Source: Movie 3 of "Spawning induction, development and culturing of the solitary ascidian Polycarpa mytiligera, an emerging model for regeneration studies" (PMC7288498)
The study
The authors collect adults of this solitary Red Sea ascidian, study their spawning in open and closed aquarium systems, rear the offspring in Petri dishes at about 25 °C, and describe larvae, metamorphosis and juveniles by light and confocal microscopy and histology.

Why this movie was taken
It is part of the basic description of the juvenile stage. It shows one 13-day-old juvenile; the caption does not say whether age is counted from settlement, as in the figures. The view is a single panel that looks like transmitted light, with no fluorescent marker mentioned. No treatment is mentioned. The authors added white text labels and arrows: "Oral siphon" in the first frame and "Heart" in the last. The plane of focus differs between these two frames. Many frames in the file are repeats. No clock is printed, and the frame interval and playback speed are not stated. Scale bar (red) 100 µm.

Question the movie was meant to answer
Which body structures and organs can be made out in a live juvenile of this age, where do they lie, and what, if anything, moves in them?

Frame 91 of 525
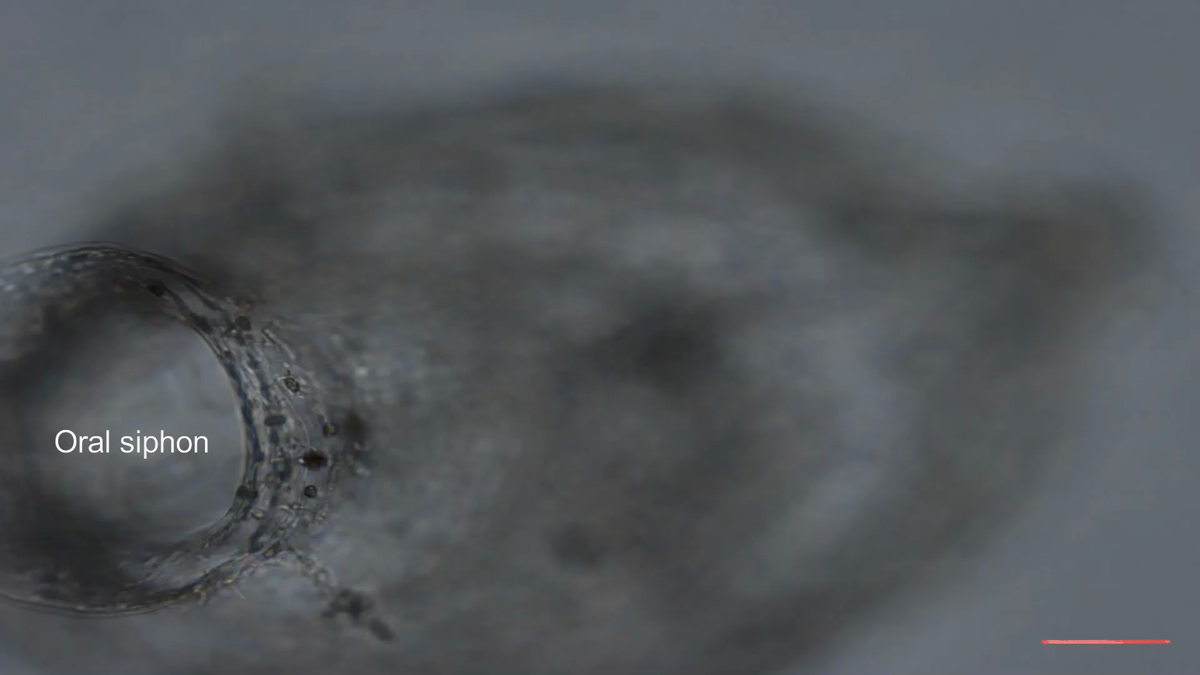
This 13-day-old juvenile is a small filter feeder built around a pharyngeal basket. In ascidians generally, cilia lining the pharyngeal slits (stigmata) draw water in through the oral siphon, mucus from the endostyle traps food and carries it to the gut, and filtered water leaves by the atrial opening. A tubular heart drives blood cells through open channels and periodically reverses direction. The animal is nearly transparent and untreated, so the movie asks how much of this anatomy and motion can be seen in life.

Here the oral siphon is open, its round mouth roughly 200 µm across. The siphon muscle is therefore probably relaxed, as in a feeding or resting animal, although one frame cannot show water flow. Fine strands curve around the opening within the wall, probably including the circular muscle that closes it. Among them lie scattered dark, rounded cells, perhaps pigment cells or blood cells; without a marker I can't separate the two. A short cell-studded strand leaves the siphon base toward the body.

Focus lies at the siphon, so the pharynx, gut and heart cannot be resolved in the body behind it. The denser central shadow might be gut, and the tapered far end could be a body or tunic extension.

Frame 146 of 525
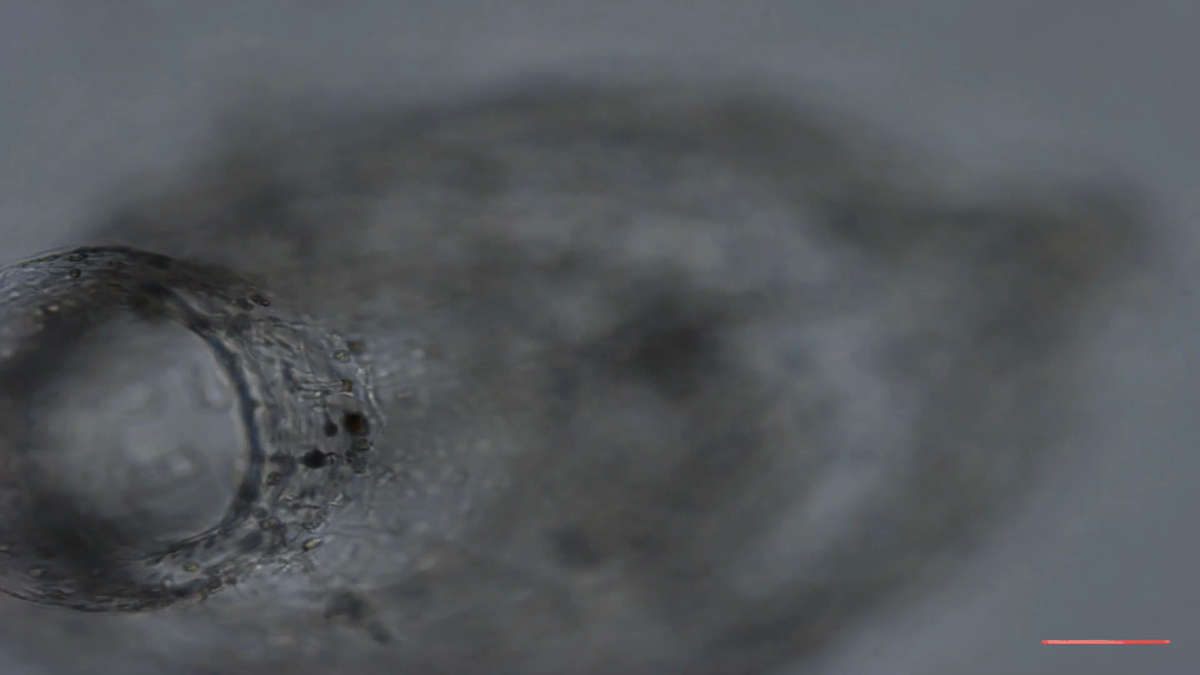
The siphon holds its open shape, with no sign of a closing contraction: its outer outline and the width of its mouth barely change. For most of the interval the picture is essentially static, probably repeated frames, so it says little about how still the animal really is. The late change is mainly a shift of focus, apparently down the siphon wall toward its base, and not tissue movement.

That shift shows the wall is layered. Fine fibres and small rounded cells appear nearer the base, and a brownish-dark cell or cluster that was blurred there becomes sharp. The large dark cell beside it keeps its place, which slightly favours a resident, perhaps pigmented, cell over a circulating one. The cell-studded strand blurs as the deeper wall sharpens, so it lies at another depth, possibly in the tunic or outer body wall.

Vague shapes within the opening could be oral tentacles or the pharynx below. No water flow or blood flow can be identified yet.

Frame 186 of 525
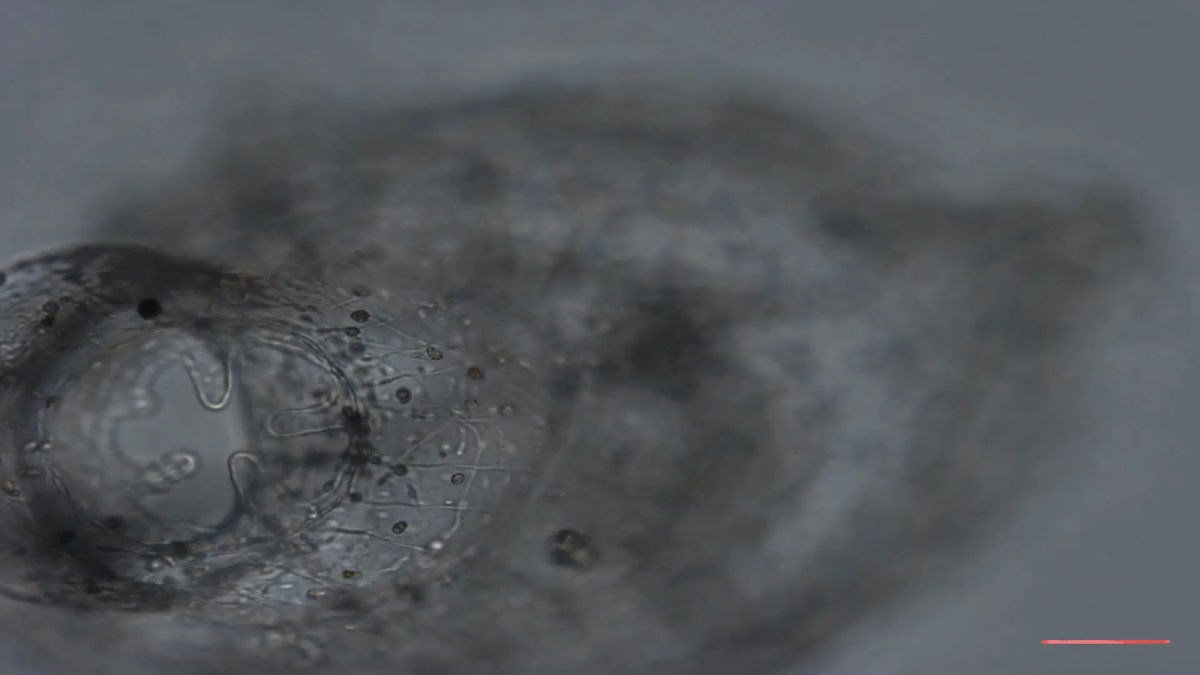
The juvenile already has a ring of oral tentacles guarding its intake. As focus goes deeper, at least four or five blunt, unbranched fingers, the clearest about 25 µm wide, sharpen one after another, pointing into the lumen from a thin circular rim at the siphon base. This settles the earlier doubt: most of the vague shapes in the opening were tentacles, not pharynx. Simple tentacles fit a styelid. In other ascidians they screen incoming water, and their mechanosensory cells can trigger closure or squirting when large particles touch them. Here they keep their positions as they sharpen, and the siphon stays open, so no such response is seen.

Beyond the rim, thin straight strands fan into the body wall, probably longitudinal muscle fibres that shorten the siphon, although nerves are possible. Scattered rounded, pigmented-looking cells lie among them without evident streaming, again favouring resident cells. A darker cluster farther into the body sharpens too, but its identity is unclear.

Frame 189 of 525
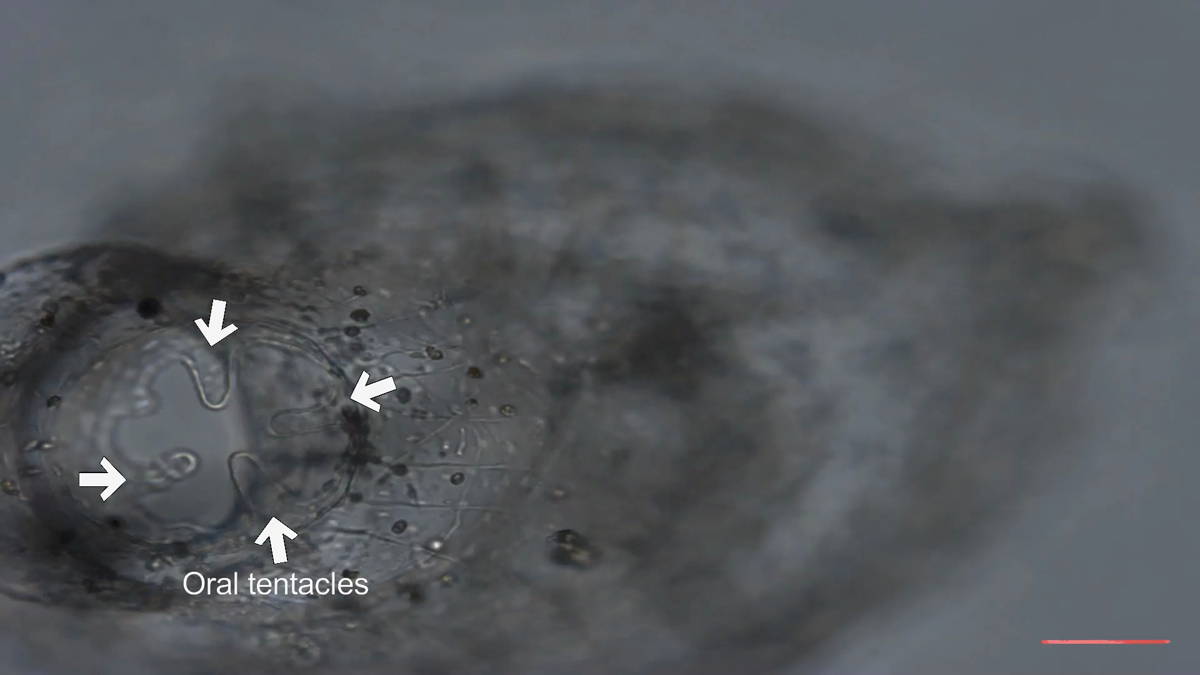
The juvenile's intake ring holds still over these three frames: the siphon stays open and the tentacles neither bend nor withdraw. The authors' label now confirms the fingers as oral tentacles. Four are marked, standing well apart around the rim, so that incoming water would have to pass between them; the blurred lobe on the far side may be a fifth, but it is not marked.

The tentacle nearest the body looks fainter, yet its tip and base keep their positions, so a slight change of focus explains this better than retraction. Small granules show inside the uppermost tentacle. They could be epithelial cells or blood cells in a central channel, since ascidian tentacles generally contain blood spaces, but nothing is seen flowing through it. The dark cluster at the rim, beside the body-side tentacle's base, also stays put, consistent with resident pigmented cells, though so short an interval is weak evidence.

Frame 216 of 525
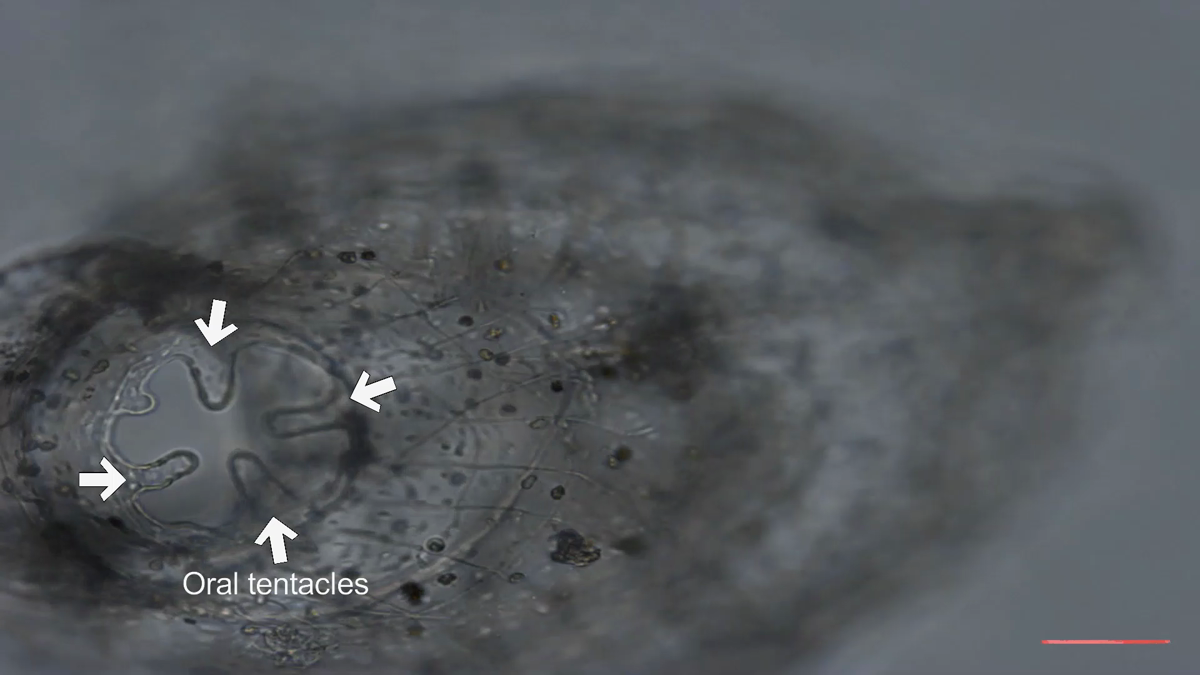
The juvenile keeps its intake open and its tentacles extended while focus travels deeper, and the ring proves to hold at least five tentacles, not just the four marked. The blurred far-side lobe sharpens into a stub roughly 20 µm long, under half the length of its neighbours. It may be a younger tentacle, since ascidians generally add tentacles as they grow, although foreshortening is possible.

The marked far-side tentacle first appears as an isolated oval tip, then joins the rim as its base sharpens. It therefore slopes through depth; it is not growing or extending. The body-side tentacle regains contrast in place, supporting the earlier reading that it had not retracted. Granules lie within a thin outer layer in the far-side tentacle, consistent with epithelium around a blood space, but no flow can be followed.

In the body wall, long strands now sharpen farther from the siphon, crossed by a faint curved line, probably longitudinal and circular muscle. Neither set visibly shortens.

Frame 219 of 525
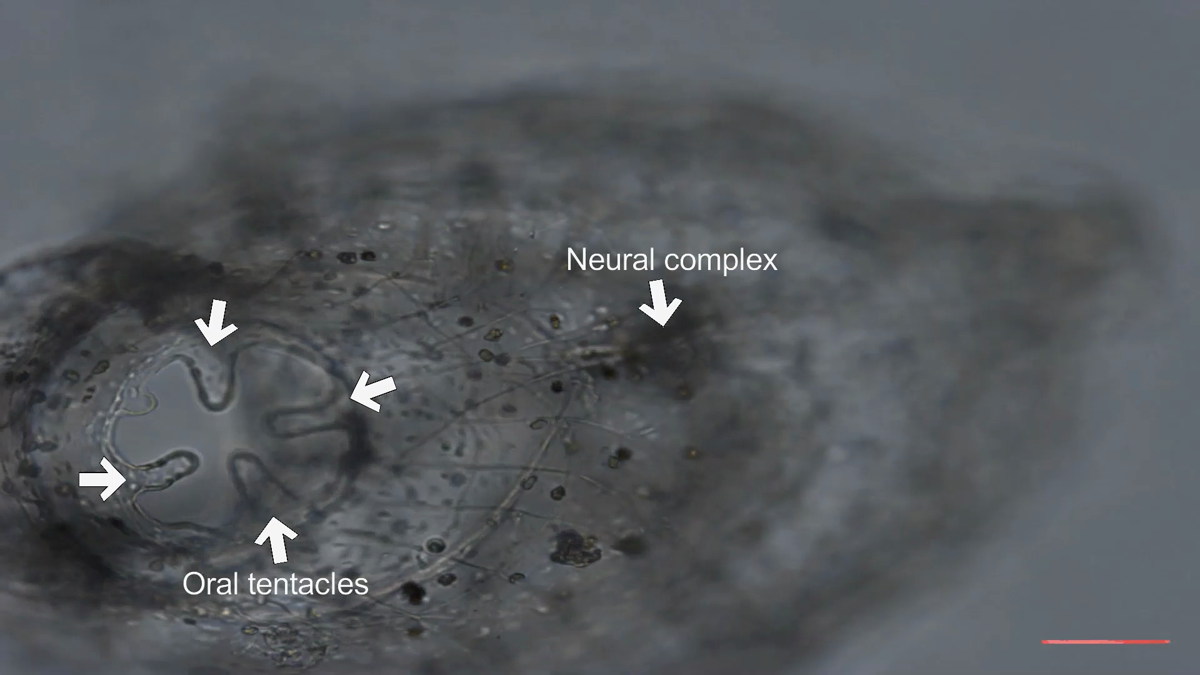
The juvenile's nervous centre now comes into the account: the authors' label places the neural complex in the dark, still-blurred patch in the body wall about 250 µm from the tentacle ring. In ascidians generally it comprises the cerebral ganglion and neural gland, lies dorsally between the siphons, and sends nerves to the siphon muscles. The wall in view is therefore probably dorsal, with the atrial siphon expected beyond the patch. Ganglion and gland can't be separated here, and overlying pigment cells may cause much of the darkness.

Several fine strands run from the siphon side toward the patch, so some of those I read as longitudinal muscle could be anterior nerves. The faint curved line sharpens into a continuous band roughly concentric with the siphon base. It may be circular muscle, but the ciliated peripharyngeal band is another possibility. Tentacles and rounded wall cells keep their positions, so only focus has changed and no neural response is visible.

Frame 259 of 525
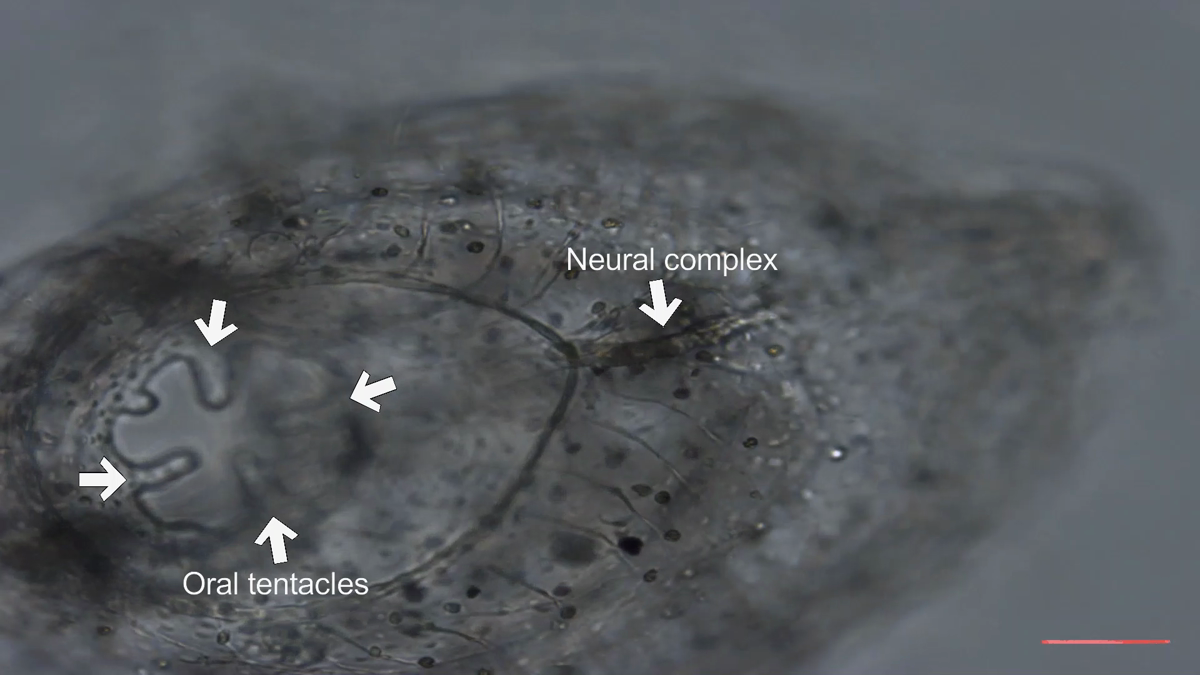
The juvenile's pharynx entrance now becomes readable, with the neural complex just behind it. The curved band sharpens into two arms, each about 10 µm thick, that meet in a shallow point where the dark neural tissue begins. This dorsal junction fits the peripharyngeal band better than the circular muscle I first favoured, though a blood channel running alongside can't be excluded. In ascidians generally this ciliated band carries the mucus net from the endostyle dorsally around the pharynx, but no beating or mucus transport is visible here.

The neural complex resolves from a patch into an elongated body, roughly 150 µm with its trailing strands, along the probable dorsal midline. Ganglion, gland and overlying pigment still can't be separated.

The body-side tentacles blur while the far-side ones stay sharp, so the tentacle ring is tilted. Tentacles and wall cells hold their positions, so focus has descended and the siphon has not contracted. One thing does move: at about 235–248 a very faint, broad shadow crosses the siphon lumen from its far side toward the body while the tentacle outlines stay put. Its source must lie deeper and out of focus. A beating heart is possible, but no wall or blood cell is resolved.

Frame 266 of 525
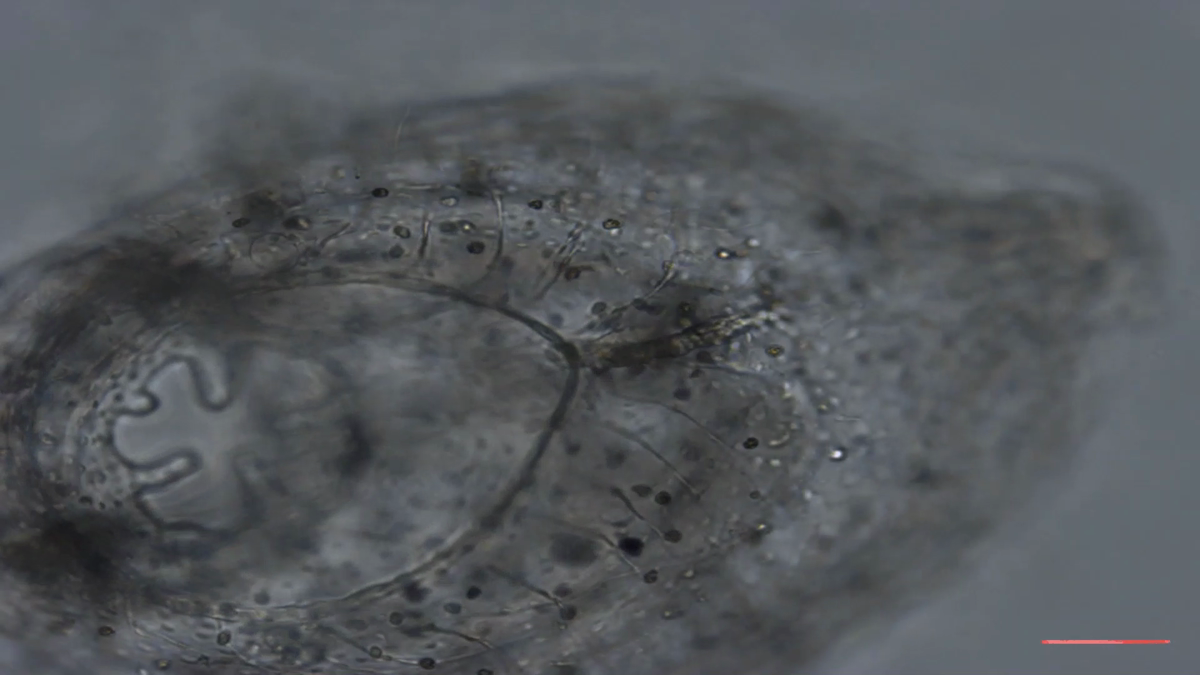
The juvenile shows no contraction here: its siphon stays open, the sharp tentacles keep their shape and spacing, and the peripharyngeal band still meets the neural complex at the same shallow point. The interval is very short and may include repeated frames, so this says little about how often the animal squirts or closes.

With the labels gone, more of the wall around the neural complex can be read. Short, separate fibres, many about 50 µm long, are spaced along the outside of the band on both flanks and run outward from it. Most do not converge on the ganglion, so these are more likely slips of longitudinal siphon or body-wall muscle than nerves, although those beside the complex could still be nerves.

Small refractile granules or cells trail from the complex's rear end, and a few nearby sharpen slightly in place, as a small focus change would produce. None can be followed moving, so blood flow remains undetected.

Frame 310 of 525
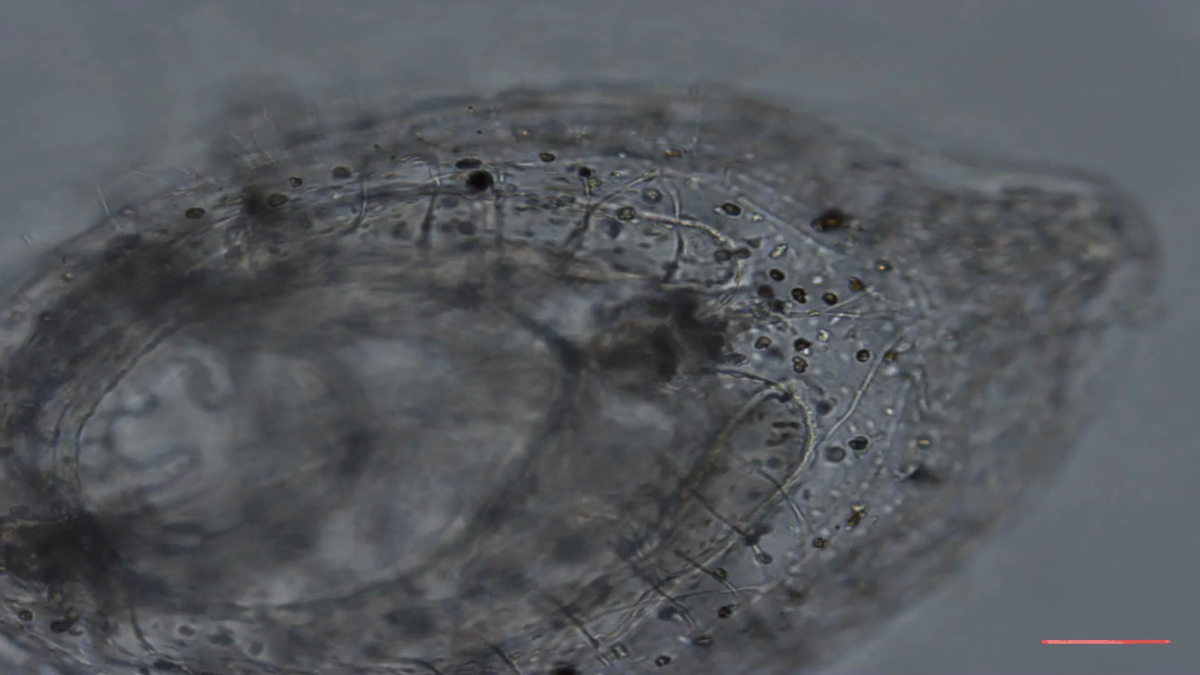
The juvenile's pharynx now shows paired structures on either side of the dorsal midline. Behind the neural complex, two rounded edges sharpen, roughly mirror images across it. The clearer one bends back as a long slot running parallel to the peripharyngeal band. That shape suits the dorsal ends of the first transverse gill slits (stigmata), which in ascidians open from the pharynx into the atrial chambers. The front margins of those chambers are an alternative, because no beating cilia can be seen.

The fibres cross these edges, supporting body-wall muscle overlying the pharynx, while forked strands farther back could be muscle or nerve. The neural complex resolves into a lobed mass about 110 µm long as its granular tail blurs, so the two lie at different depths. Around it, yellowish-brown cells about 10 µm wide come into view. Those that can be followed stay in place, so pigment cells or stationary blood cells both fit.

Focus has descended and neither siphon contracts. At about 274–283, however, a faint shadow again crosses the oral siphon's lumen toward the body, as it did earlier, between tentacles that hold still. The repeat in the same direction makes an internal moving organ more likely, probably the heart lying deeper, although nothing of it is resolved.

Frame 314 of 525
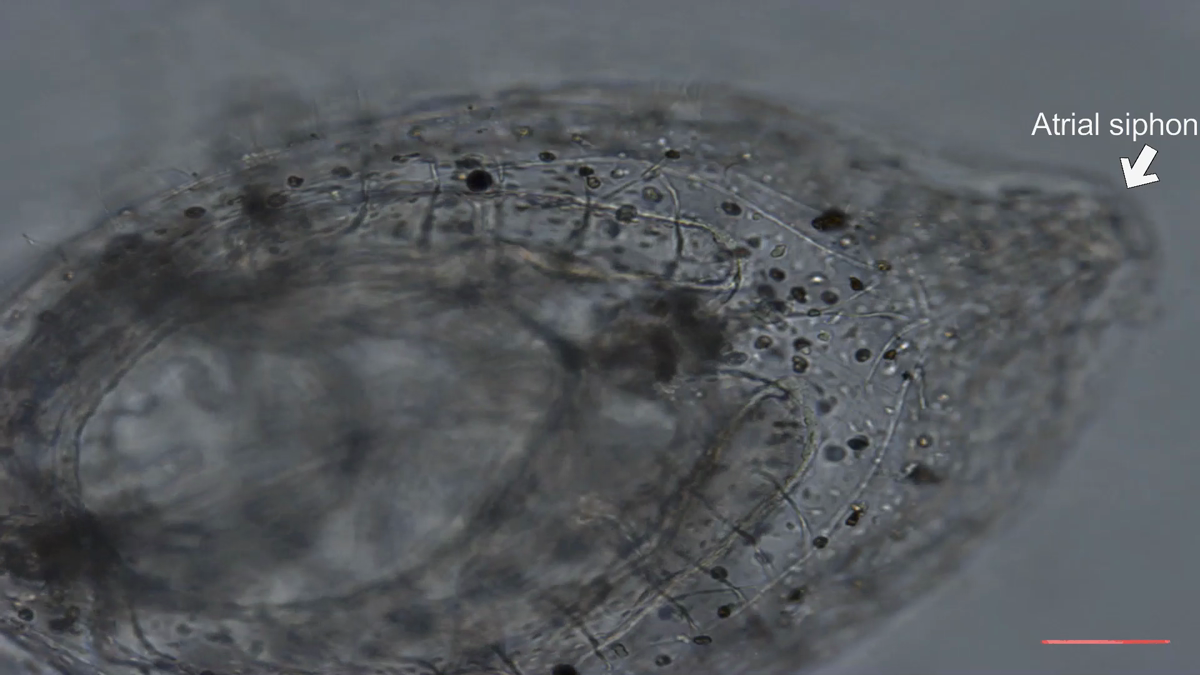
The juvenile's water outlet can now be placed: the authors' label identifies the tapered end, which I first thought might be a body or tunic extension, as the atrial siphon. Its tip lies roughly 375 µm beyond the neural complex, so the complex sits between the two siphons and the wall in view is indeed dorsal. In feeding ascidians, water filtered through the stigmata collects in the atrial chamber and leaves here. The siphon is still blurred, so neither its opening nor any outflow can be judged.

With a small focus change, two long strands, each at least 150 µm, sharpen on either side of the midline and slant toward the base of this siphon. They do not visibly start at the neural complex, so body-wall or siphon muscle seems likelier than nerve, though nerve isn't excluded. The oral tentacles blur while the yellowish-brown cells I can follow keep their places. Neither contraction nor circulation is evident.

